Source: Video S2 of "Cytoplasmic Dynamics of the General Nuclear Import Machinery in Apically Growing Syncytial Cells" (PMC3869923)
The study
The authors tag two nuclear transport proteins, the importin-α homologue KapA and the importin-β1 homologue KapB, with fluorescent proteins. They film them in living vegetative hyphae, which are multinucleate cells that grow at the tip, and examine their distribution in the cell.

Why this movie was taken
KapA, the cargo adapter of the import pathway, had earlier been described as a nucleoplasmic protein, and the authors wanted to examine it in live hyphae. The cell belongs to a haploid strain expressing KapA::mRFP, otherwise wild type for transport, with no drug stated. Single panel, one fluorescence channel, shown in greyscale that appears inverted (darker = more KapA::mRFP signal). The signal was very weak, so the authors reduced the number of frames and the exposure time. The printed clock is in seconds and runs from 0.00 to 4.80 over 49 frames, about 0.1 s apart. No scale bar in the movie. The file does not label which end of the hypha is the tip.

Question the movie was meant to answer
Where is KapA::mRFP in the hypha, and does its distribution change over a few seconds?

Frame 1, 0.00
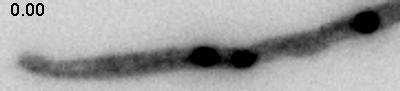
This hypha is one multinucleate cell, and its nuclei depend on steady import of proteins made in the shared cytoplasm. From other work, importin-α binds cargo carrying a classical nuclear localisation signal and links it to importin-β1 (here KapB), which carries the complex through the nuclear pores. Inside, RanGTP releases the cargo, and a dedicated exportin returns importin-α to the cytoplasm. KapA therefore shuttles, and its steady-state location reflects the balance of import, export and binding on each side. The movie tests where that balance lies and whether it shifts over seconds.

At the start, KapA::mRFP is strongly concentrated in three nuclei, two of them close neighbours, while a weaker, slightly uneven pool fills the cytoplasm out to the rounded free end, probably the growing tip. The nuclei are so dark in this display that nucleoplasm, nucleolus and envelope cannot be told apart. Their strong retention of KapA suggests interphase, since A. nidulans nuclei partly open their pores in mitosis and many nuclear proteins then disperse. The close pair could be recent sisters or simply neighbours. Faint texture between them may be cytoplasmic KapA or noise, given the weak signal. A single frame shows this distribution, but not the shuttling behind it.

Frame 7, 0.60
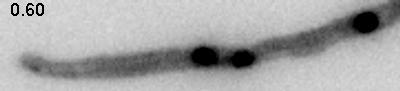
KapA keeps its high level in the three nuclei over this interval, but part of the cytoplasmic KapA is already on the move. A darker patch starts just behind the rounded end and travels inward, reaching about one hyphal width from the end by 0.60. It covers roughly 1.2 hyphal widths per second and stays compact, whereas a free protein released from one spot would spread out. Transport by a motor, with KapA riding on some structure, is therefore a better guess than diffusion, although this channel shows neither the carrier nor its track.

The rest of the cytoplasmic mottling changes from frame to frame without a pattern, as expected for noise over a soluble pool. The KapA::mRFP signal also fades along the whole hypha, the cytoplasm losing about 13%, while the dark nuclear outlines tighten. Loss from both pools together fits photobleaching best. Net import should have strengthened the nuclei, but slight net export could be diluted in the larger cytoplasm without showing. Balanced shuttling would also leave no trace here.

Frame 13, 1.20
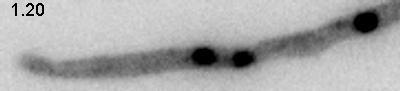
The moving KapA patch stalls. After its run inward it slips back slightly and then stays about three-quarters of a hyphal width behind the rounded end, where it is still visible as a small dark spot at 1.20. Keeping a compact spot in one place for several tenths of a second suggests that this KapA is held on a structure, because free protein would disperse. In other work, early endosomes in fungal hyphae move both ways along microtubules, driven by kinesin-3 and dynein, and load onto dynein at microtubule plus ends (PMC4148197). A stop this close to a probable tip could be a similar turning point, but that is a guess.

The three nuclei keep their strong accumulation and spacing. The fade continues, leaving the cytoplasm at a little under four-fifths of its starting signal, and the nuclear outlines shrink again, probably because their edges dim and not because the nuclei become smaller. Broader unevenness persists in the bulging stretch between the close pair and the third nucleus, where differences in thickness or organelles that exclude KapA could produce it without local binding.

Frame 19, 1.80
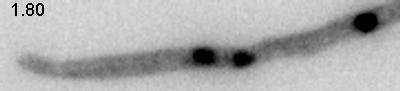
The stalled KapA patch sets off again. From about 1.40 it moves away from the rounded end toward the close pair, at a little over one hyphal width per second, and is about 1.3 widths behind the end by 1.80. A broader dark patch also appears in the cytoplasm about three widths behind the end. A patch that stops and then resumes a directed run fits cargo engaging a motor better than drift of the cytoplasm, since the nuclei and the mottling around it do not move along with it. Only a small part of the KapA behaves this way; most of the cytoplasmic signal stays diffuse.

The nuclei hold their positions and strong accumulation, with no visible net transfer between compartments. The outlines of the close pair shrink more than that of the third nucleus, which may hold more KapA or lie better in focus, but its saturated interior prevents a comparison of concentrations. Steady nuclear levels do not mean that nuclear KapA is immobile: balanced shuttling would look the same, and measuring it would need selective bleaching of one compartment.

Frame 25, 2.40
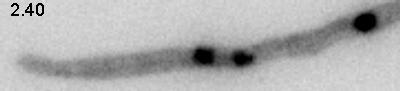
KapA patches now travel in both directions through the cytoplasm between the rounded end and the close pair. One continues inward from the end, while the broader patch farther back moves toward the end. They meet at about 2.20 to 2.30, roughly two hyphal widths behind the end, and a dark spot then heads on toward the end. The patches probably pass each other, but a collision with reversal cannot be excluded where their signals merge. Opposite runs at similar speeds within the same stretch cannot come from bulk cytoplasmic flow, and they fit motors working both ways along cytoskeletal tracks. Other recordings from this study are described as showing KapA and KapB patches moving together, so these patches may carry both importins.

All three nuclei keep their positions and strong accumulation. The cytoplasm has fallen to about two-thirds of its starting signal without an opposite gain elsewhere, so bleaching remains a better explanation than net transport. The smaller nucleus of the close pair now narrows toward the third nucleus, as dimming reveals less KapA, or a thinner part of the nucleus, on that side.

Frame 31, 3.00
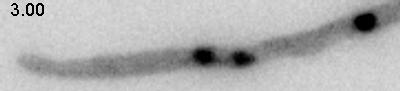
A compact KapA patch runs steadily toward the rounded end. It covers about one hyphal width in this interval and is about one width from the end by 3.00, the clearest single run so far. Its steady pace over several tenths of a second indicates active transport, probably along a microtubule. The motor is not visible; the study reports that cytoplasmic movement of KapA is inhibited without the kinesin-3 UncA, so that motor is a candidate. The run brings KapA, perhaps with importin partners or cargo, toward the probable growing region and away from the nuclei.

The diffuse pool around the patch shows no such motion. A soluble protein of this size could diffuse a micrometre or more in this time, so that pool probably mixes quickly enough to supply all three nuclei without transport.

All three nuclei hold their positions and strong accumulation, and none changes against its surrounding cytoplasm. The smaller nucleus of the close pair keeps its taper toward the third nucleus, now with a greyer margin, while finer notches in its outline come and go within noise.

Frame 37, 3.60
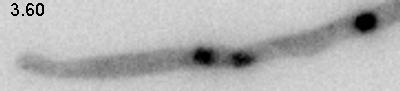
The KapA patch that has been running toward the rounded end slows as it nears it, becomes fainter, and by about 3.50 lies within half a hyphal width of the end. This arrival is less certain than the run before it, because the patch is now close to the noise. If it is the same structure, KapA has been carried nearly two widths in a little over a second.

KapA remains concentrated in all three nuclei, but the close pair now shows some of its loss of signal. The smaller nucleus has turned from nearly solid to grey and grainy inside, and its larger neighbour has a broader grey margin on the side facing it. The grain rearranges from moment to moment, so it does not map a nucleolus or chromatin. The third nucleus stays uniformly dark, probably because it is still beyond the display's range. Bleaching remains the simplest explanation, since even bleaching would reveal the dimmest nucleus first, although slight net export diluted in the cytoplasm cannot be excluded. Mitotic dispersal lacks support, because both nuclei remain well above the cytoplasm and no spreading cloud of KapA develops around them.

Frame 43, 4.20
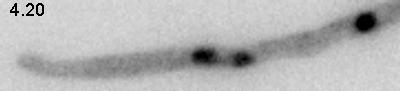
KapA remains concentrated in the three nuclei, and the close pair now gives some hint of where it lies inside them. As their signal comes within the display's range, both look darkest toward the interior and grade to grey outward, with no persistent dark rim. That favours a mainly nucleoplasmic pool over one held at the nuclear pores, although blur could hide a thin rim around nuclei this small. The smaller nucleus changes outline from moment to moment, but taken over the interval it still narrows toward the third nucleus, so the taper probably reflects its real shape, tilt or KapA content.

The third nucleus stays solidly dark although it shares the cytoplasm with the pair. It may retain more KapA, through its import–export balance or internal binding, or simply be thicker or better focused. The cytoplasm neither darkens nor forms a cloud around any nucleus, so mitotic dispersal still lacks support.

No clear patch runs through the cytoplasm now. The last stretch beside the rounded end holds slightly more signal relative to the rest than it did before the patch arrived, which may mean that some KapA stayed there.

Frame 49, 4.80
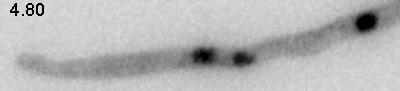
KapA ends the recording concentrated in all three nuclei, with a fainter pool through the cytoplasm to the rounded end and no visible net movement between the two compartments. The steady overall pattern hides real motion: earlier in the recording compact KapA patches ran both toward and away from the end, though no clear run crosses the cytoplasm now. The patches of grain inside the close pair change from moment to moment, so they reveal no stable internal structure, while the smaller nucleus keeps its taper and the third stays too dark to show any detail.

Over nearly five seconds the cytoplasm has lost about half its signal. In the last second the interior of the smaller nucleus and the cytoplasm dimmed by similar fractions, about 5% and 7%, as bleaching of both pools would produce. This supports an interphase-like steady state, while exchange across the nuclear envelope remains unseen.

High concentration in nuclei does not mean that most KapA is there. Summed over the visible hypha, the cytoplasm gives about three times the signal of the nuclei, although clipping undercounts the nuclei and any autofluorescence would add to the cytoplasm.

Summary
KapA, as importin-α, joins cargo carrying a classical nuclear localisation signal to KapB for passage through the nuclear pores. From other work, RanGTP then frees the cargo inside and an exportin returns KapA to the cytoplasm, so its steady-state location reflects import, export and binding on each side.

At 0.00 s, KapA::mRFP was strongly concentrated in three nuclei, two of them close together, with a weaker pool filling the cytoplasm to the rounded end. This pattern held to 4.80 s without visible net transfer, while the cytoplasm lost about half its signal, most simply through photobleaching. Within the steady pool, faint compact patches moved. One ran inward from the end until about 0.70 s, stalled, and left again at about 1.40 s. Another ran toward the end, met the first at about 2.20 to 2.30 s some two hyphal widths behind it, and approached the end by about 3.50 s. By about 3.60 s the close pair had dropped partly into the display's range, darkest toward the interior, while the third nucleus stayed solidly dark. No cloud of KapA spread from any nucleus, so the nuclei are probably in interphase.

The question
The movie answers this partly. KapA is concentrated in nuclei and present at a lower level throughout the visible cytoplasm. A mainly nucleoplasmic location fits the close pair from 3.60 to 4.80 s, which show no persistent dark rim, but blur could hide a pool at the envelope.

The nuclear and cytoplasmic pattern does not visibly change over 4.8 s, but part of the cytoplasmic KapA does change place: patches move in both directions at a little over one hyphal width per second between the rounded end and the close pair. Saturated nuclei and bleaching could hide small shifts, so stable nuclear-to-cytoplasmic ratios are not established. The movie does not measure shuttling, and elsewhere in the hypha patches this faint could be missed.

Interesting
1. Some cytoplasmic KapA rides in patches that stall, restart and run both ways, as motor cargo does. Early endosomes in fungal hyphae move this way along microtubules with kinesin-3 and dynein (PMC4148197), and the study reports that movement is inhibited without the kinesin-3 UncA. Confidence is high that patches move and low for what carries them. Imaging KapA with microtubule and endosome markers, with and without UncA or dynein, would test it.

2. The nuclei appear to differ in KapA signal: by 3.60 s the pair is partly grey while the third stays dark. The third may retain more KapA, or be thicker or better focused. Confidence is high for the difference in image, low for its cause. Unsaturated z-stacks with a histone marker would test it.

3. Two nuclei lie close together and the third farther away. The pair could be recent sisters still rebuilding their KapA pool, which might explain their weaker signal. This is a guess. Filming through mitosis at low exposure, with histone and pore markers, would show whether KapA disperses and how quickly it returns.

